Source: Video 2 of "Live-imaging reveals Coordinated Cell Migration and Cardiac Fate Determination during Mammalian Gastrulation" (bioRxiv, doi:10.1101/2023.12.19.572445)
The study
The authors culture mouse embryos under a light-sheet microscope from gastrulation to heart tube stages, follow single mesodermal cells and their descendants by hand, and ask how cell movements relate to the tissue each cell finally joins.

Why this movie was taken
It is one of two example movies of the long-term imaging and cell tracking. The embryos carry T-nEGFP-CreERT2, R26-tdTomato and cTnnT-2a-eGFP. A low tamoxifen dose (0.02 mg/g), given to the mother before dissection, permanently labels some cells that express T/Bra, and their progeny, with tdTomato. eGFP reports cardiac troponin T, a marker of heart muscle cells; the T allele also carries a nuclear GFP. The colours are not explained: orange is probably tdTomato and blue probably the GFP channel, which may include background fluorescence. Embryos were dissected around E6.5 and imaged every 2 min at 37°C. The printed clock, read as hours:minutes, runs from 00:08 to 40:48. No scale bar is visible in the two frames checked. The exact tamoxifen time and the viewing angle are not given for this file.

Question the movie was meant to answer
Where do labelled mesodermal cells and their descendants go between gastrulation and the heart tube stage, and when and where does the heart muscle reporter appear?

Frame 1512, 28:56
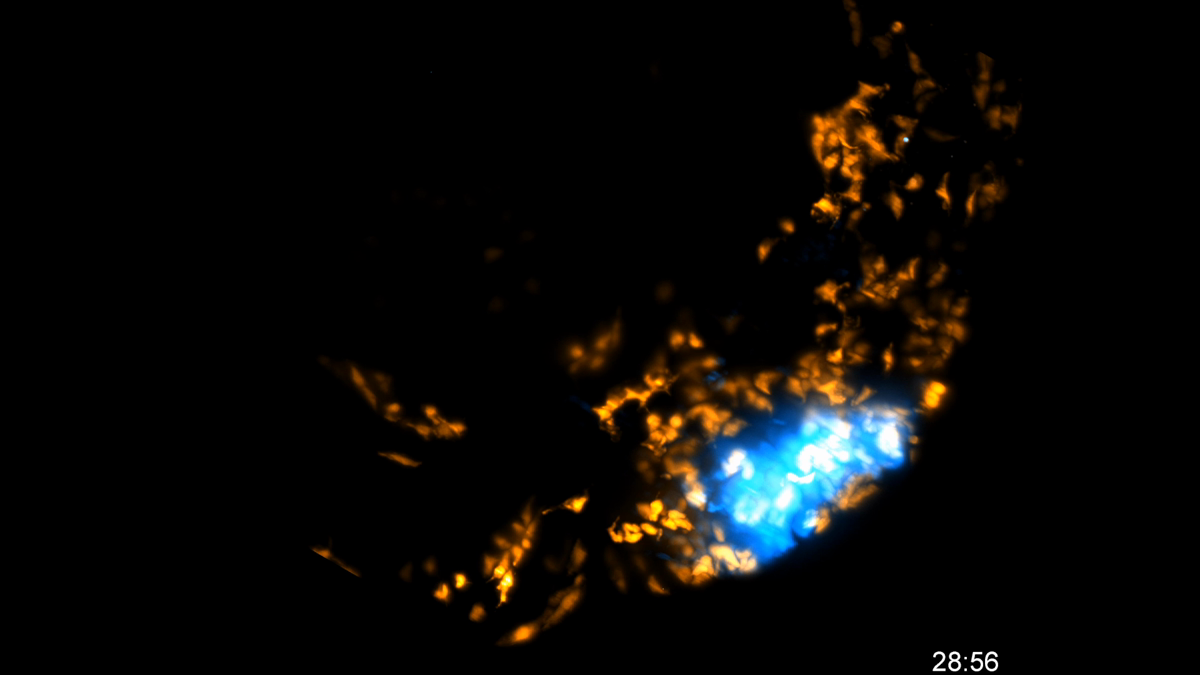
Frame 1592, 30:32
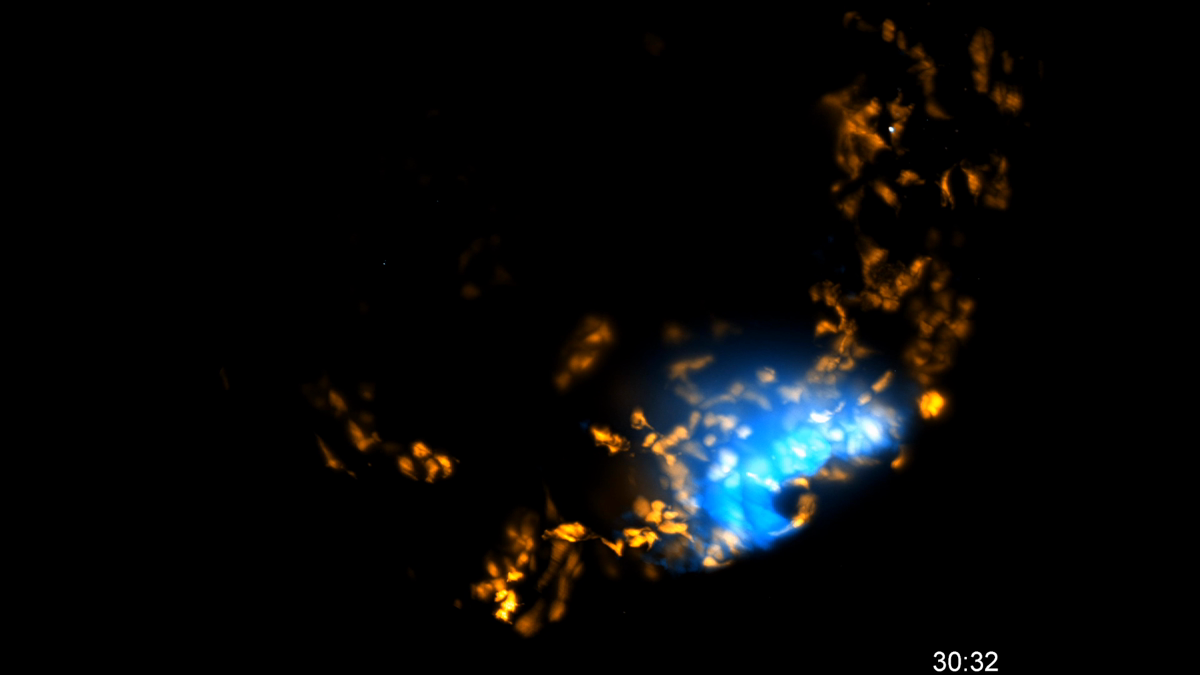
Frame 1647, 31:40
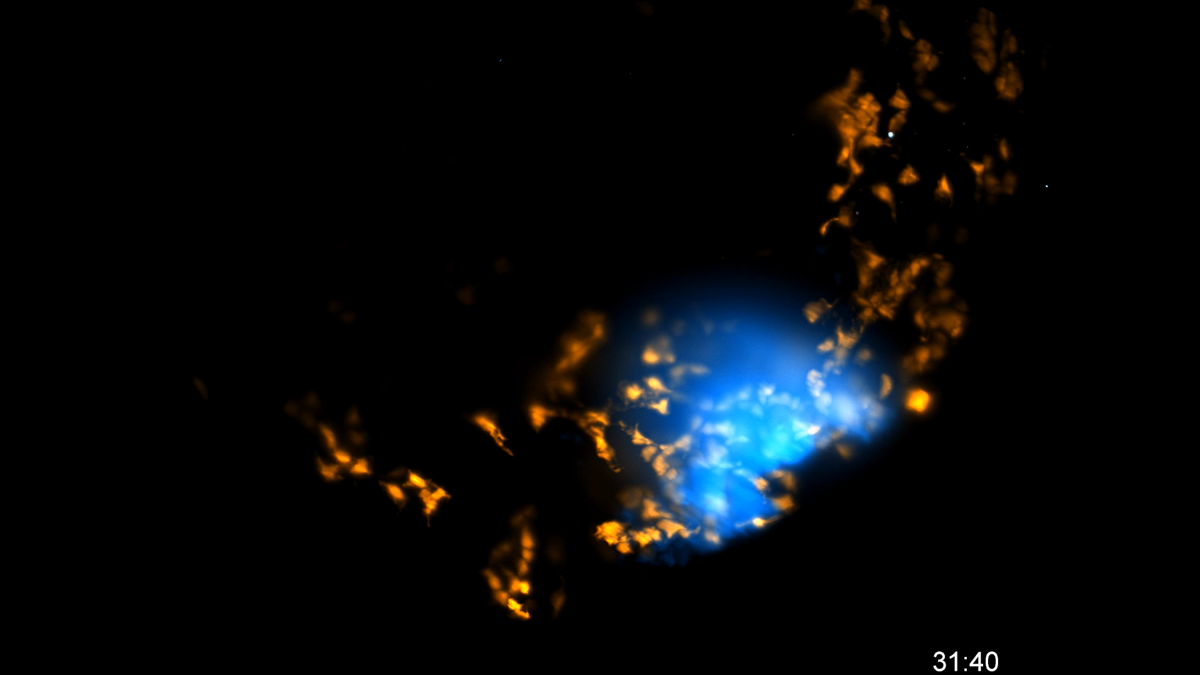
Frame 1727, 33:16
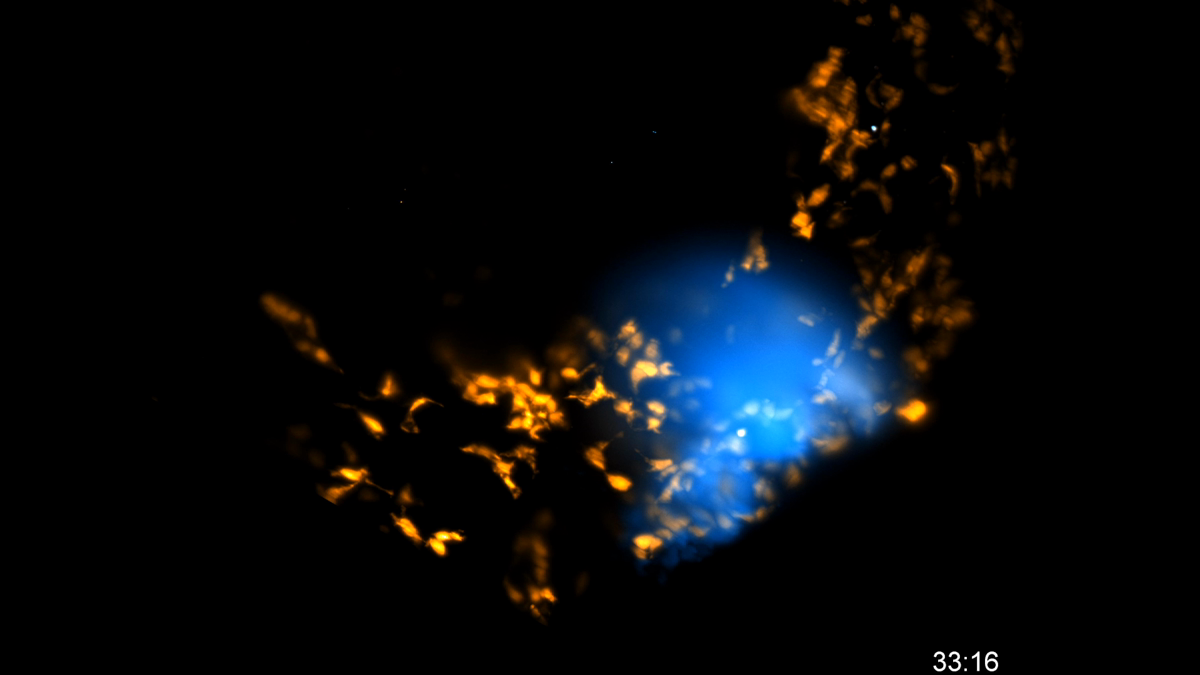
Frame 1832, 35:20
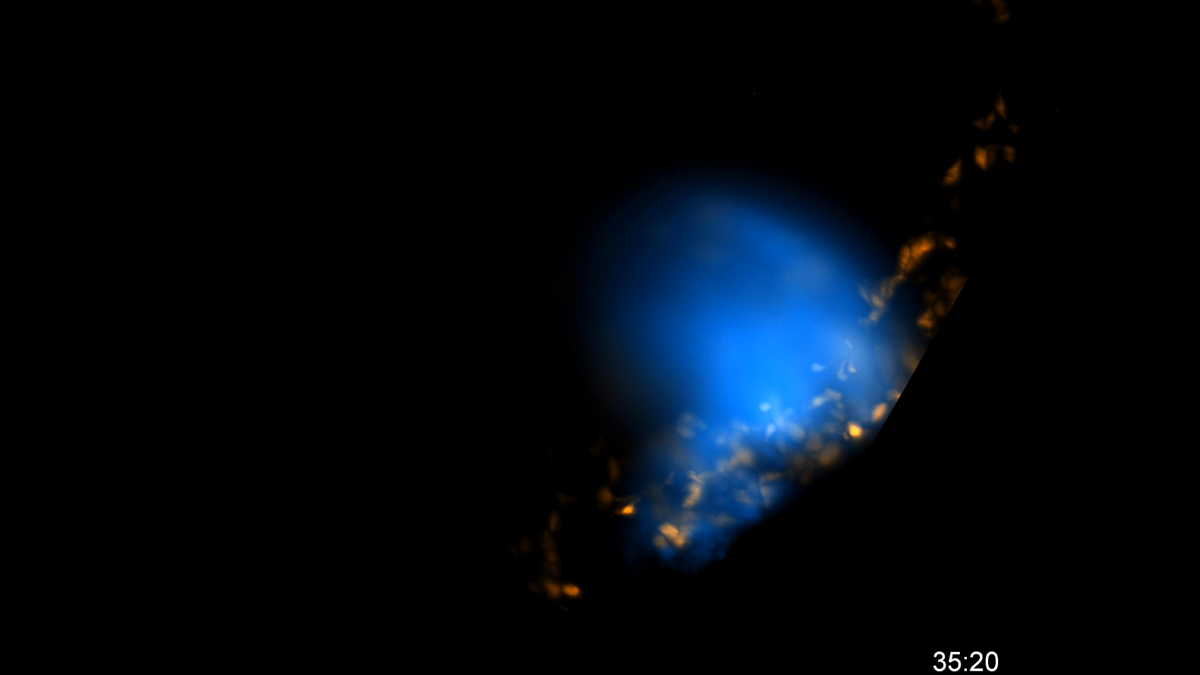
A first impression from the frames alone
The new dome is poor in tdTomato although the earlier crescent was rich in apparent double-positive patches. Seen: until about 28:56 the domain contains broad patches bright in both channels. The later dome glows in GFP with only a few pale tdTomato patches, and its core is nearly GFP alone. Known: longer-wavelength tdTomato light should generally be scattered no more than GFP, so depth blur alone need not remove it selectively. Inference: the dome may contain heart muscle from founders missed by the tamoxifen pulse, for example later-leaving or contralateral cells, so labelling time may map onto heart region. Sparse labelling, display scaling and different depth remain alternatives.

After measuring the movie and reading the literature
Red label fades as the heart dome grows
The growing heart dome looks poor in red-labelled cells in both movies that could be measured, but it still holds dim red patches and is imaged badly, so the movie cannot show that the dome comes from unlabelled founder cells.

The decisive tests are missing: red against GFP through the raw depth, and a count of labelled muscle in the fixed heart. What follows is therefore a judgement about what this movie can support.

The early heart begins as a crescent crowded with red-labelled cells and ends as a blue dome where red is scarce. This is real on screen in 2 of 2 movies measured. In Video 2, red over blue in the upper domain falls from 0.53 to 0.04, while the rim ends at 0.23. In Video 1 the top of the heart falls from 0.28 to 0.07.

The dome is not empty. At the last frame it holds 22 red peaks, all dim; the crescent had 30, one of them dim. Since the area grew 3.6-fold, peak density did fall about five-fold. The dome is also badly imaged: GFP edge strength drops threefold. In Video 1 a bright red crescent arm appears to extend upward as a dim column, though this was judged by eye and a numerical profile was inconclusive. The authors' published version says that cells moving to deeper, dorsal parts of the tube became dimmer because of their z-position. Dimming of a sparse label with depth is the best single explanation, at about 0.65.

Several results weaken it. Red spots in the dome are not wider than those at the rim, and their edge strength does not fall. Simulated in-plane blur barely changes the ratio. So blur is not the mechanism; loss of brightness, GFP haze and the display floor would have to do the work, and none was separated. Clipping hides the true crescent ratio, and between frames 1825 and 1829 over half of all red vanishes while blue rises, a change of displayed or imaged volume. The dim patches need not be muscle: the paper traces labelled endocardium into this same dome.

The proposal of later-leaving founders fits published work poorly. In this Cre line later-leaving outflow and atrial founders are the best labelled, about 90%, against 22% of left ventricle after E6+21h tamoxifen. Low ventricular labelling may well contribute, but it is already published, and the preprint relates labelling time to heart region in fixed embryos.

Verdict: observation confirmed; interpretation not supported; probably an imaging-depth and display effect, cause untested. Nothing biological is left as new. Cleared endpoint hearts would settle whether labelled fraction truly differs between crescent and tube.

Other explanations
1. Genuinely low labelled fraction in ventricular muscle (founders left before the pulse, or express little T): 0.15 as main cause, 0.4 that it contributes. For: E6+21h tamoxifen labelled 22.2% of left ventricle but 89-94% of outflow and atria, at a four-fold dose in E12.5 hearts; dome peak density falls. Against: the crescent was visibly labelled and tracked Movie 2 myocyte clones lie in it at 27 h. Untested in this embryo.
2. Less-labelled contralateral side coming into view: 0.08. For: the paper's rotated view at 28:20 looks unevenly labelled (by eye). Against: no count; depth hides the same side.
3. Display or stack change alone: 0.05. The frame 1825-1829 step is real, but the fall starts near frame 1561.
4. Later-leaving founders missed by the pulse (first reader): 0.03. Later-leaving outflow and atrial founders are the best-labelled in this line, and Video 1, with the earlier pulse, looks the same (1 of 1).
5. Bleaching or loss of tdTomato: 0.02. Red outside the heart is near stable to frame 1789. After 1829 the cells in view differ, so late bleaching is not tested.

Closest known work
PMC12170898 (opened in passages), nearest: the EMBO J version of this study. Same: cells became dimmer on moving deep and dorsal during crescent-to-tube change, and tracking was stopped there. Differs: concerns tracking and the GFP threshold. Left as new: only the measured red/blue fall in two display movies, which is not a biological result.
PMC8158918 (opened): same T-CreERT2;tdTomato system; labelling time maps onto heart region, and left ventricle is poorly captured. Differs: E12.5 endpoint, higher dose; later founders are better labelled, opposite to the first reader's suggestion.
PMC5731822 (opened in passages): live crescent-to-tube imaging; shape change first, then precursors added dorsally. Differs: other reporters, no such label loss in the passages read.
PMC10864180 (abstract only): restoring deep contrast in GFP time-lapse movies.

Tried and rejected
In-plane blur as full explanation: simulated, rejected. Red spots wider in the dome than at the rim: tested, not supported; my earlier reading from autocorrelation at frames 2037-2109 alone was too selective. General bleaching: unlikely up to frame 1789. Dome without red: rejected, 22 peaks at frame 2109. Numerical tracing of the Video 1 column: inconclusive. Backward tracking of 1 dome patch: usable only to about frame 1661. Labelled fraction: not measurable from clipped projections.

